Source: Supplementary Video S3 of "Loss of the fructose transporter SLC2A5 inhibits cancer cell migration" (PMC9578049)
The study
The authors use CRISPR/Cas9 to edit SLC2A5, the gene for a fructose transporter (GLUT5), in human cancer cell lines, and compare edited with unedited cells in culture and in chick, mouse and zebrafish hosts.

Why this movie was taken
It is a time-lapse of HT1080 human fibrosarcoma cells injected into the vasculature of the chicken embryo chorioallantoic membrane (CAM), made to observe extravasation in vivo. Top row, labelled HT1080tdT: unedited cells. Bottom row, labelled HT1080tdT-ε2A5: SLC2A5-edited cells. Left panels include the vasculature (grey); right panels show the same fields without grey. Red is tdTomato, filling the tumour cells; green is mitochondria; blue is nuclei (DAPI), which can look purple over red. Yellow or orange is green over red. The file has no descriptive caption; it was identified from its number, labels and text. Frame interval, total duration and scale are not given.

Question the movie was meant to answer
How do the tumour cells and their mitochondria behave over time in the CAM, and does this differ between unedited and SLC2A5-edited cells?

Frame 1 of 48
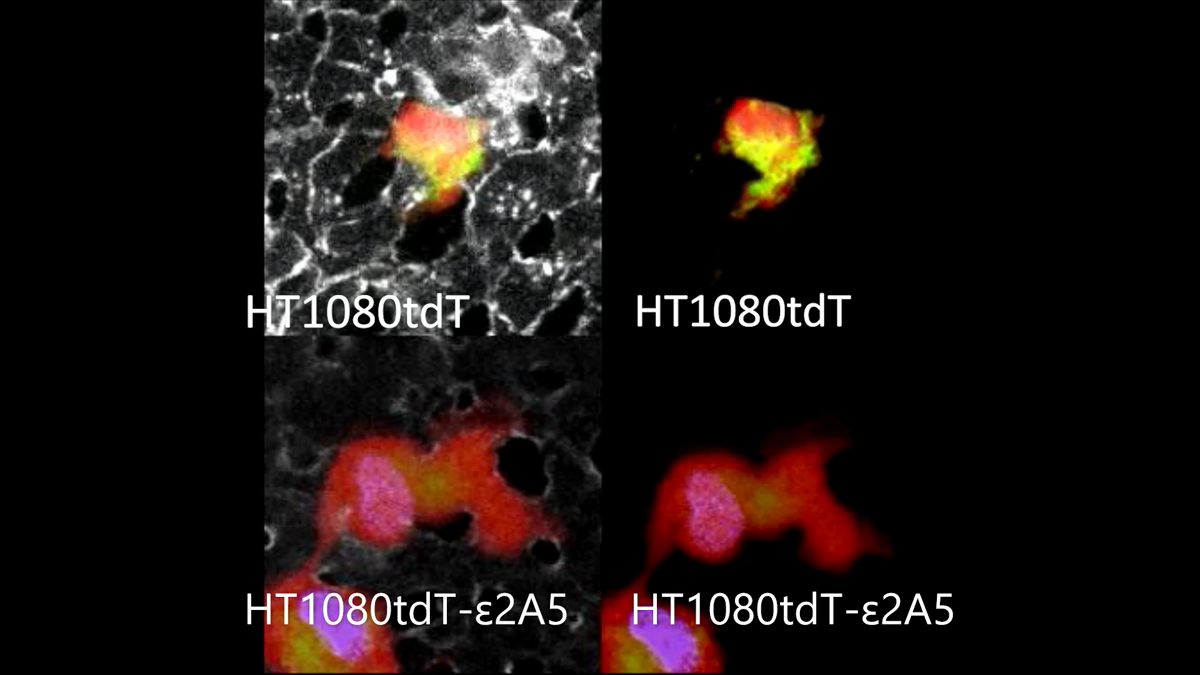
HT1080 fibrosarcoma cells have been put into the chick CAM circulation, where a tumour cell typically lodges in a narrow capillary, deforms to fit, and then pushes protrusions between endothelial cells into the stroma; in lectin-labelled CAM, such protrusions have been seen passing through the endothelium into unlabelled stroma (PMC6756237). This demands force generation and cell-shape change, and mitochondria can supply ATP close to where it is used. GLUT5 carries fructose passively across the plasma membrane, so editing SLC2A5 should limit one possible carbon source; the movie asks whether shape, movement and mitochondrial placement then differ.

At the start, the unedited cell is compact and angular, wedged among vascular outlines and dark gaps that are probably unlabelled tissue between capillaries. Its mitochondria crowd one side and extend into a tapering arm, while the mitochondria-poor end holds the nucleus, marked by weak DAPI that gives it only a pinkish tint. This nucleus-behind, mitochondria-in-front arrangement could precede movement, but one frame cannot show that.

The edited cells are spread and lobed, one moulded around neighbouring gaps and apparently linked to a second by a thin strand. Its nucleus is displayed about as large as the unedited one, so magnification is probably similar, yet its cell covers about 2.5 times the area. DAPI is much stronger here, while the mitochondrial signal is a faint, diffuse pool beside each nucleus. Differences in labelling or focus could explain this, so it does not yet establish fewer mitochondria. Whether any cell has left its vessel is also unresolved.

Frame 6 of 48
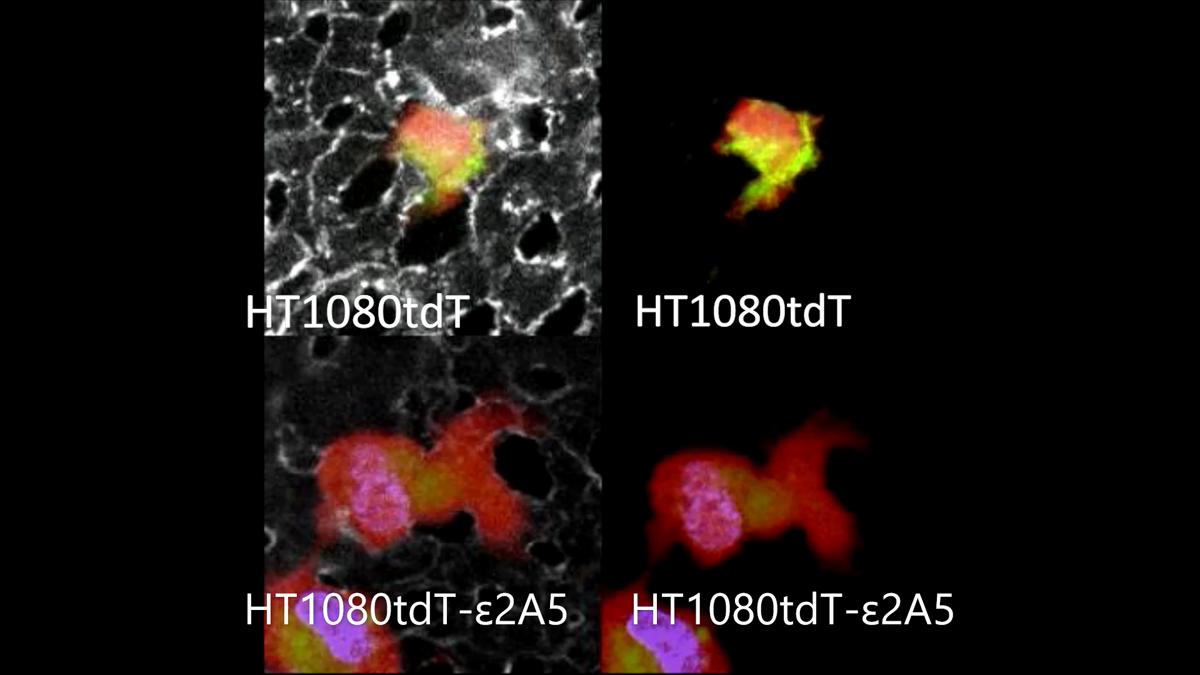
The edited cell is redistributing its cytoplasm between two arms while its body stays anchored. The arm curving over the large avascular-looking gap has lengthened and filled with tdTomato, while the lobe on the other side of that gap has narrowed and its tip has pulled back. Competing protrusions of this kind usually reflect actin-driven extension at one end and actomyosin contraction at another, with the cell squeezing along the capillary channels around tissue pillars. Some of the change may be a focal shift, since nearby vessel outlines and the nuclear texture also altered, and the thin strand toward its neighbour has faded. Its mitochondrial pool remains beside the nucleus and has not visibly entered the growing arm.

The unedited cell holds its position and outline. Mitochondria were already present almost to the arm's tip and reach no further now; they only fill the arm's middle and the opposite edge a little more continuously. So early on, the edited cell is not immobile: it changes shape more than the unedited one. Neither has visibly crossed a vessel wall.

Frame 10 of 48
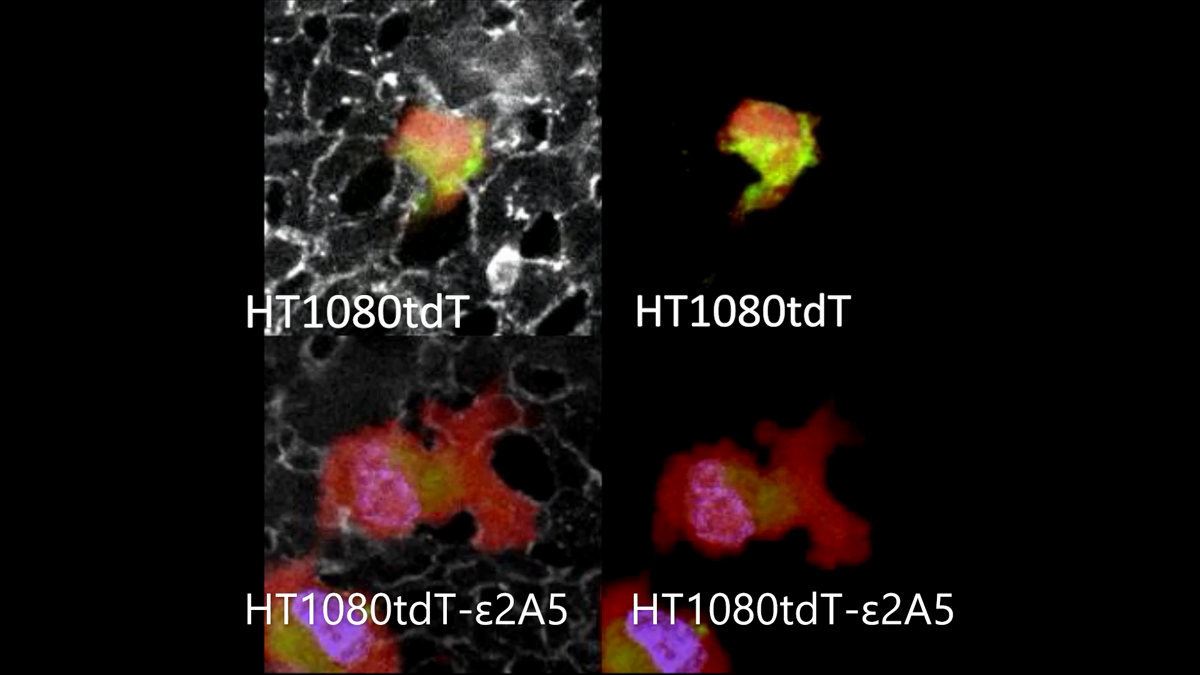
The edited cell keeps probing rather than committing to one direction. The lobe that had narrowed has broadened again with a blunt, tdTomato-filled end, while the arm curving over the large gap has lost its extended tip and put out a small bud on its opposite side. The earlier withdrawal of that lobe was therefore temporary, not a lasting shift of cytoplasm into the other arm. Local actin growth and cortical contraction probably drive these reversals, with the gaps limiting where cytoplasm can go. The nucleus looks waisted in the panel without vasculature, which could mean squeezing or a slight focal change. Mitochondria remain pooled beside it, outside the moving lobes.

The unedited cell stays lodged, its mitochondria still packed through the body and into the short arm. Nearby, a rounded cell bright in the vascular channel has appeared, probably a host blood or phagocytic cell that binds or takes up the label. Neither tumour cell has visibly left its vessel.

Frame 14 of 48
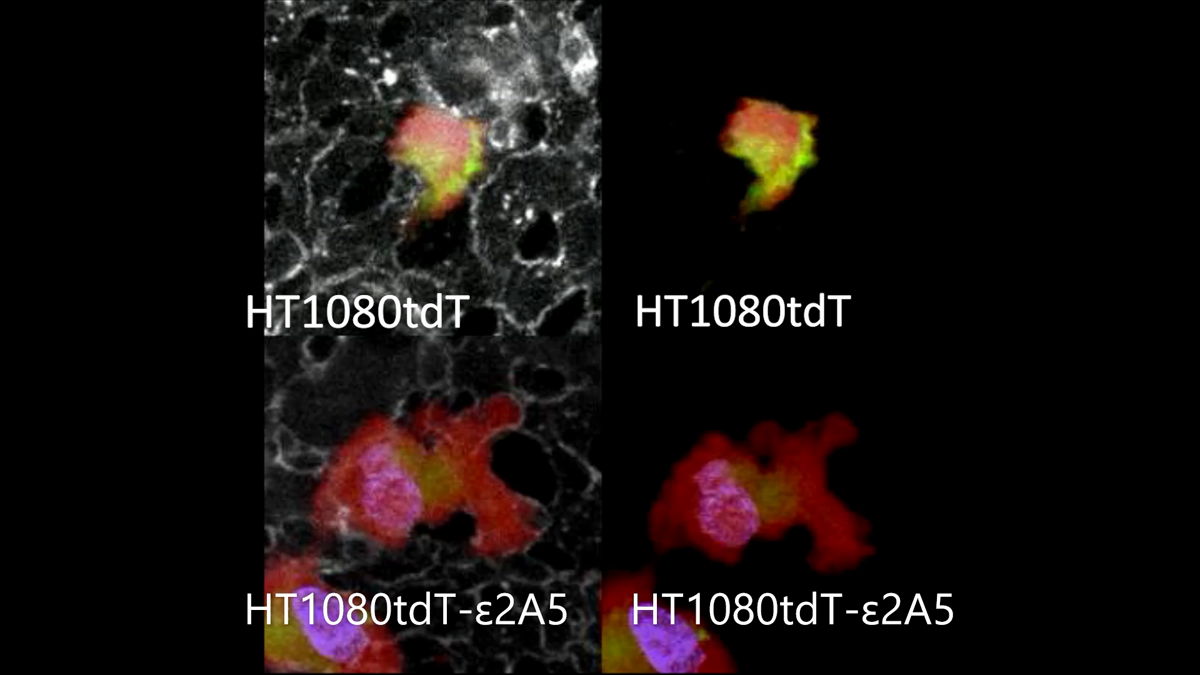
The edited cell keeps remodelling its edges around a nearly stationary core, so its activity still looks like exploration rather than migration. The arm over the large gap has swapped its faint, pointed end for a rounded knob hugging the gap's rim, and the opposite lobe has gone from blunt to tapered. The gap, probably a tissue pillar, seems to guide both arms. Rounded ends could be pressure-driven blebs and tapered ones actin-driven, but no cytoskeletal marker tests this. The nucleus keeps a notch near its narrower end, so the waist is more persistent than a momentary flicker, though squeezing and focus remain hard to separate. The mitochondrial pool still sits beside it, outside both arms.

The unedited cell stays wedged, with only a minor change at its arm tip, where mitochondria remain dense nearly to the end. The bright rounded cell has left the nearby channel, which fits a host cell passing through and suggests that this capillary bed remains open around the lodged tumour cell. Another bright, rounded body has appeared at the edge of the field, either the same host cell further along or a different one. Neither tumour cell has visibly extravasated.

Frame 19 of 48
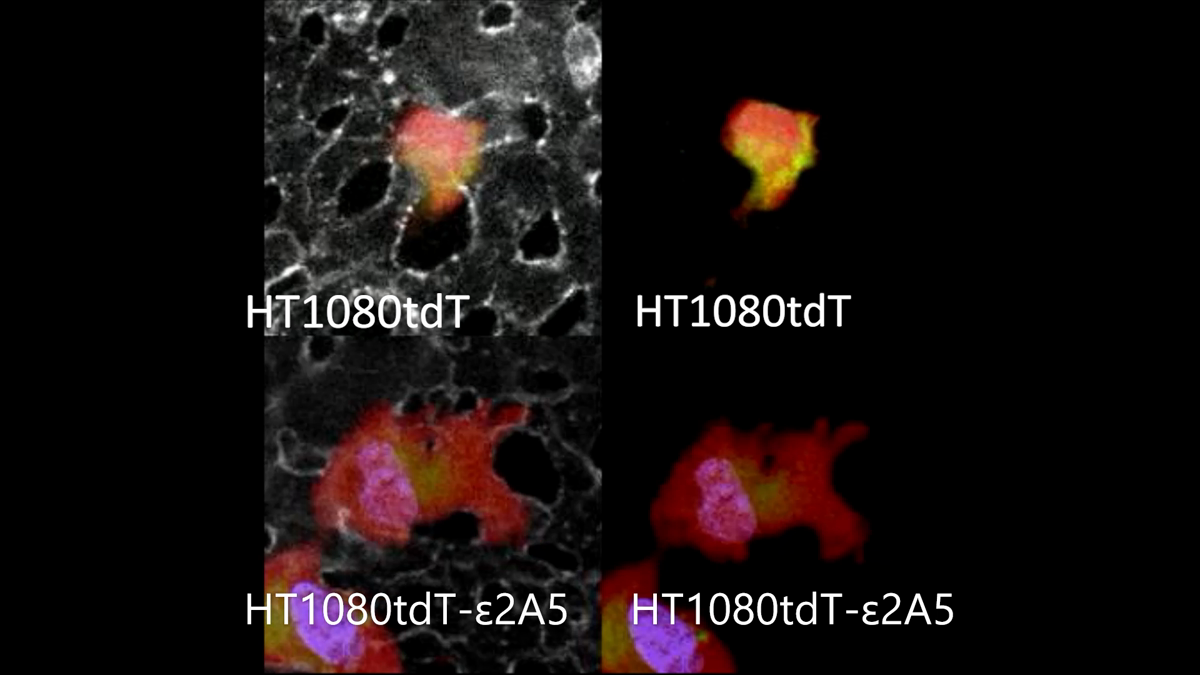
The unedited cell's arm lies where a breach of the endothelium could occur. With the vessel walls more sharply defined, a bright rim encircles the dark gap below the cell but is interrupted where the mitochondria-rich arm overlaps it. If the gap is a tissue pillar, this would fit an invasive protrusion entering stroma. However, the arm overlapped the gap in the same way from the start and the cell's outline has barely changed, so sharper focus has exposed an existing arrangement, and overlap in depth could mimic crossing. The mitochondrial signal has fallen relative to tdTomato across the whole cell, not in the arm alone, so it does not show mitochondria withdrawing.

The edited cell has spread between its arms: cytoplasm fills the former notch along its upper edge, leaving a small hole, probably a narrow pillar it has wrapped around. The rounded knob has become a slender finger and short projections line that edge, suggesting renewed actin-driven extension, while the opposite lobe has shortened slightly. The nucleus remains waisted. Its mitochondrial pool stays beside it, fainter but outside both arms. The neighbouring cell's tdTomato now reaches closer to it, narrowing the space that the thin strand once bridged.

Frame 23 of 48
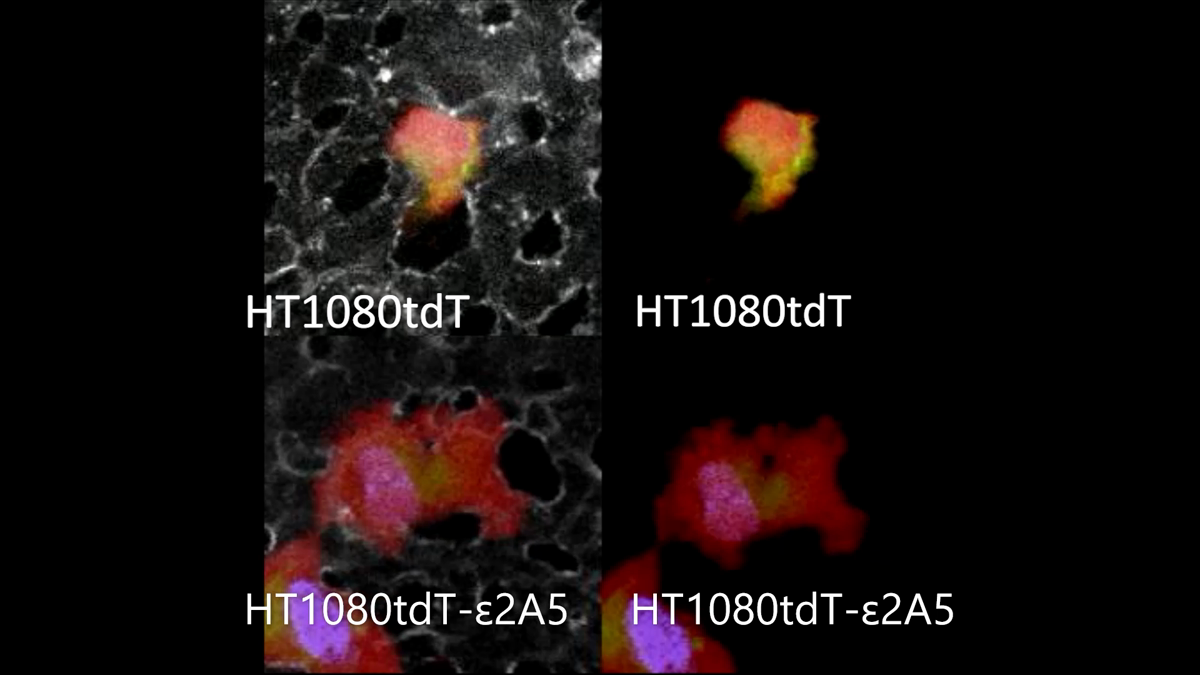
The edited cell pulls in its exploratory finger and rounds up that side while still spreading locally elsewhere. The finger over the large gap has collapsed into a broad, blunt shoulder, and the projections along the upper edge have merged into low lobes. Cytoplasm now overlaps one of the small gaps there, and a short lobe has pushed out beyond the nucleus at the opposite edge. Such turnover probably combines actin-driven extension with cortical contraction, but the cell gains no net distance. The small hole persists, which favours a real pillar through or against the cell over momentary noise. The nucleus now looks smoother and more oval, the first clear loss of its waist, but its softer texture leaves focus a likely cause. The mitochondrial pool stays put. The neighbouring cell has pushed a broad, tdTomato-filled process up to this cell, so the two again appear to touch after the thin strand between them had disappeared.

The unedited cell remains wedged, its mitochondria-rich arm still overlapping the interrupted rim of the gap. That contact is stable, but the arm has not clearly advanced, so extravasation remains unproven.

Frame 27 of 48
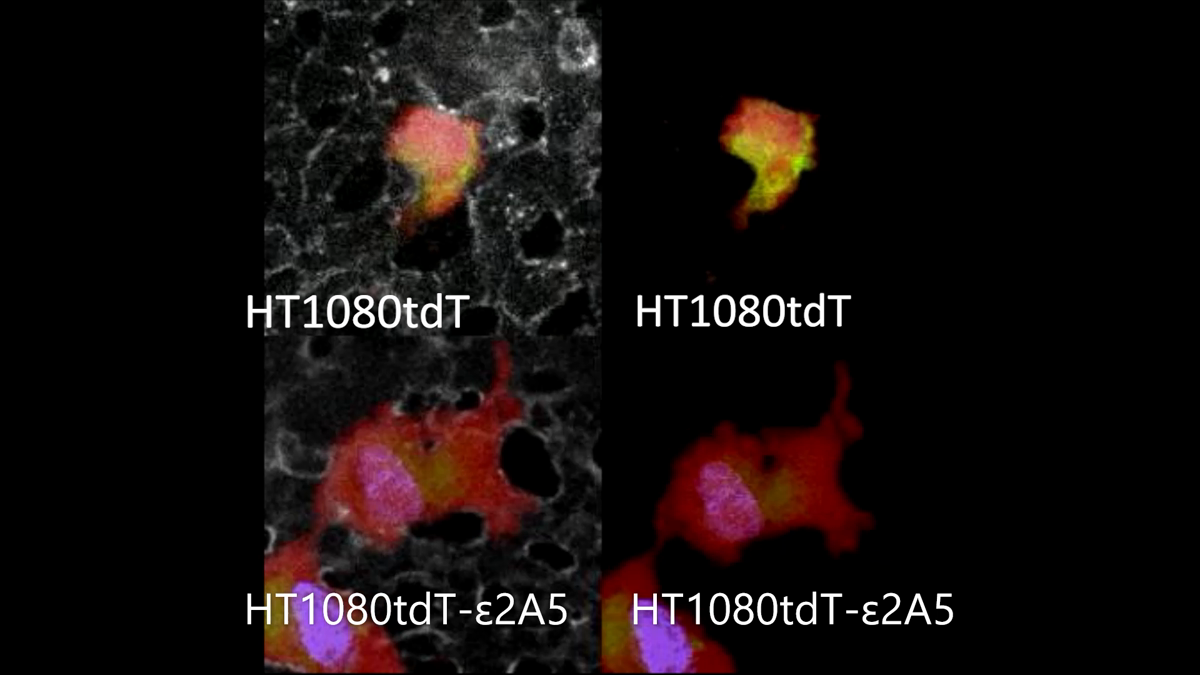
The edited cell now makes its longest reach in some time, sending a slender, tdTomato-filled process from the shoulder that had just rounded up. The process passes between the small pillar at the upper edge and the large gap, then runs on about two-thirds of a nuclear length. It follows vascular-labelled territory and enters no gap, so it is probably probing along the capillary bed; crossing the wall in depth cannot be excluded. Actin-driven extension is likely, though a process swinging into focus would look similar. The low lobes beside its base have smoothed and the lobe beyond the nucleus has shrunk, as if protrusion were concentrating at one site. Mitochondria stay beside the nucleus, so this extension starts without visible mitochondrial entry.

The unedited cell makes its first clear advance: its arm tip moves about a tenth of the cell's length further along the gap's side and carries more tdTomato, even though overall brightness is falling. Mitochondria stay dense behind the tip, and the whole arm gains tdTomato and mitochondrial signal in step, as expected if cytoplasm flows or is pushed into it with its organelles. The gap's rim has blurred, so focus may contribute, and breaching remains unproven.

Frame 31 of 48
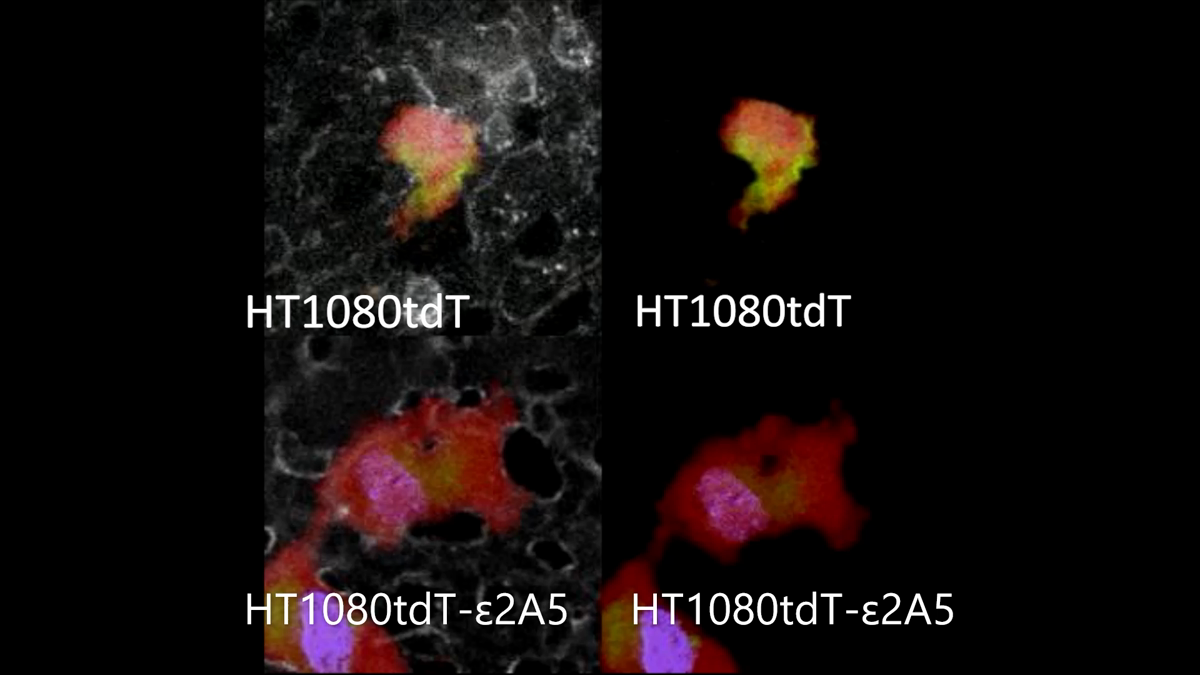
The edited cell withdraws its long reach almost as quickly as it made it, so the slender process was a probe that did not pull the cell forward. Only a short, ragged stub remains beside the small pillar. Meanwhile the neighbouring upper edge, flat before, bulges outward and fills with tdTomato up to the pillars, as though the cell had swapped a thin extension for broad local spreading. Failed adhesion followed by actomyosin retraction would explain the loss, though the process could also have left the focal plane. Mitochondria stayed beside the nucleus throughout, so this probe came and went without visible mitochondrial entry. At the opposite end, the contact with the neighbour has become a bridge about twice as wide as the original strand. The edited cell's nucleus is turning while keeping its size, and the neighbour's is turning the opposite way; traction through the bridge could contribute, but so could remodelling within each cell.

The unedited cell keeps its gain: the tip holds its position, the arm broadens and hooks more, and a thin line of mitochondria reaches nearly to the tip. The gap's rim is too faint to judge crossing. A rounded, vascular-labelled body has appeared beyond the gap, probably another passing host cell.

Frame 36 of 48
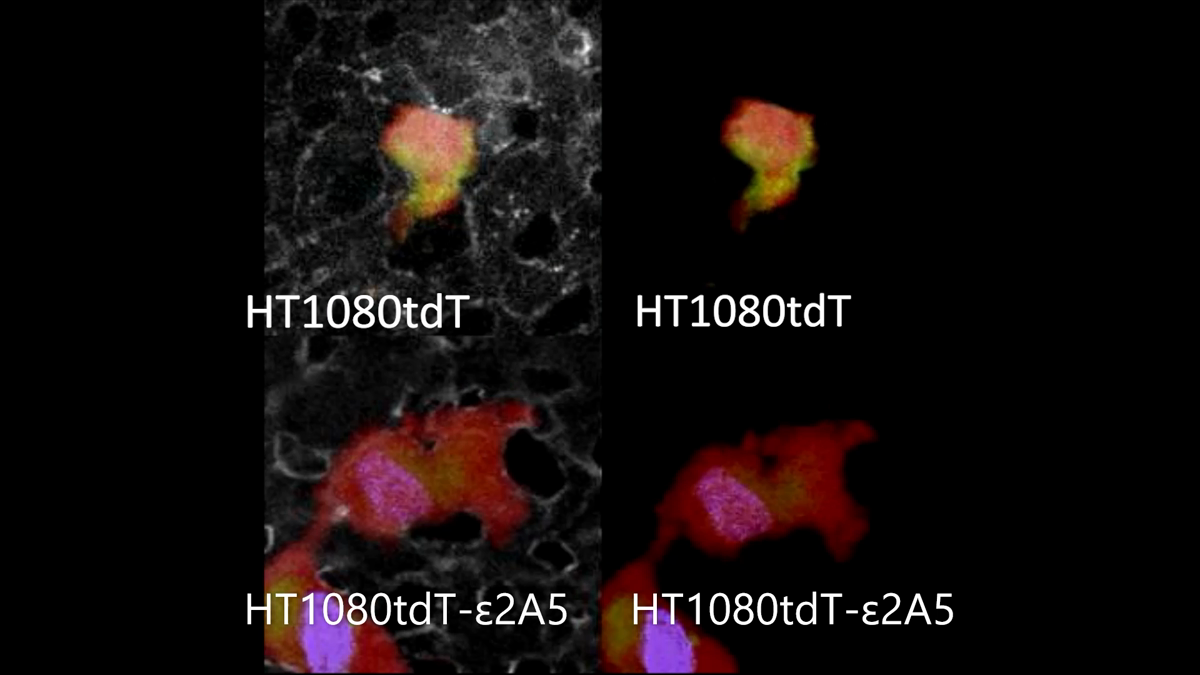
The edited cell renews its grip around the large gap: the ragged stub has become a thick, tdTomato-filled arm hooked over the gap's upper rim, and the opposite lobe has lengthened and tapered downward. The two arms now clasp the gap from either side, as expected if cytoplasm is extending through capillary space around a tissue pillar. The broad spread along the upper edge was also temporary. It has pulled back into a cleft leading almost to the small hole, which supports the idea that the cell wrapped around a narrow pillar there. Actin-driven extension and cortical contraction probably act at these separate edges. The interior is rearranging too: the nucleus turns further, and the mitochondrial pool has crept toward the base of the hooked arm without entering its outer part. The bridge to the neighbour stays thick.

The unedited cell's arm has thinned toward its tip, where tdTomato remains but mitochondria are sparse, although a faint line of them still points to the end. They remain dense in the arm's base. The rounded body beyond the gap has gone, fitting a passing host cell. Extravasation remains unproven in both.

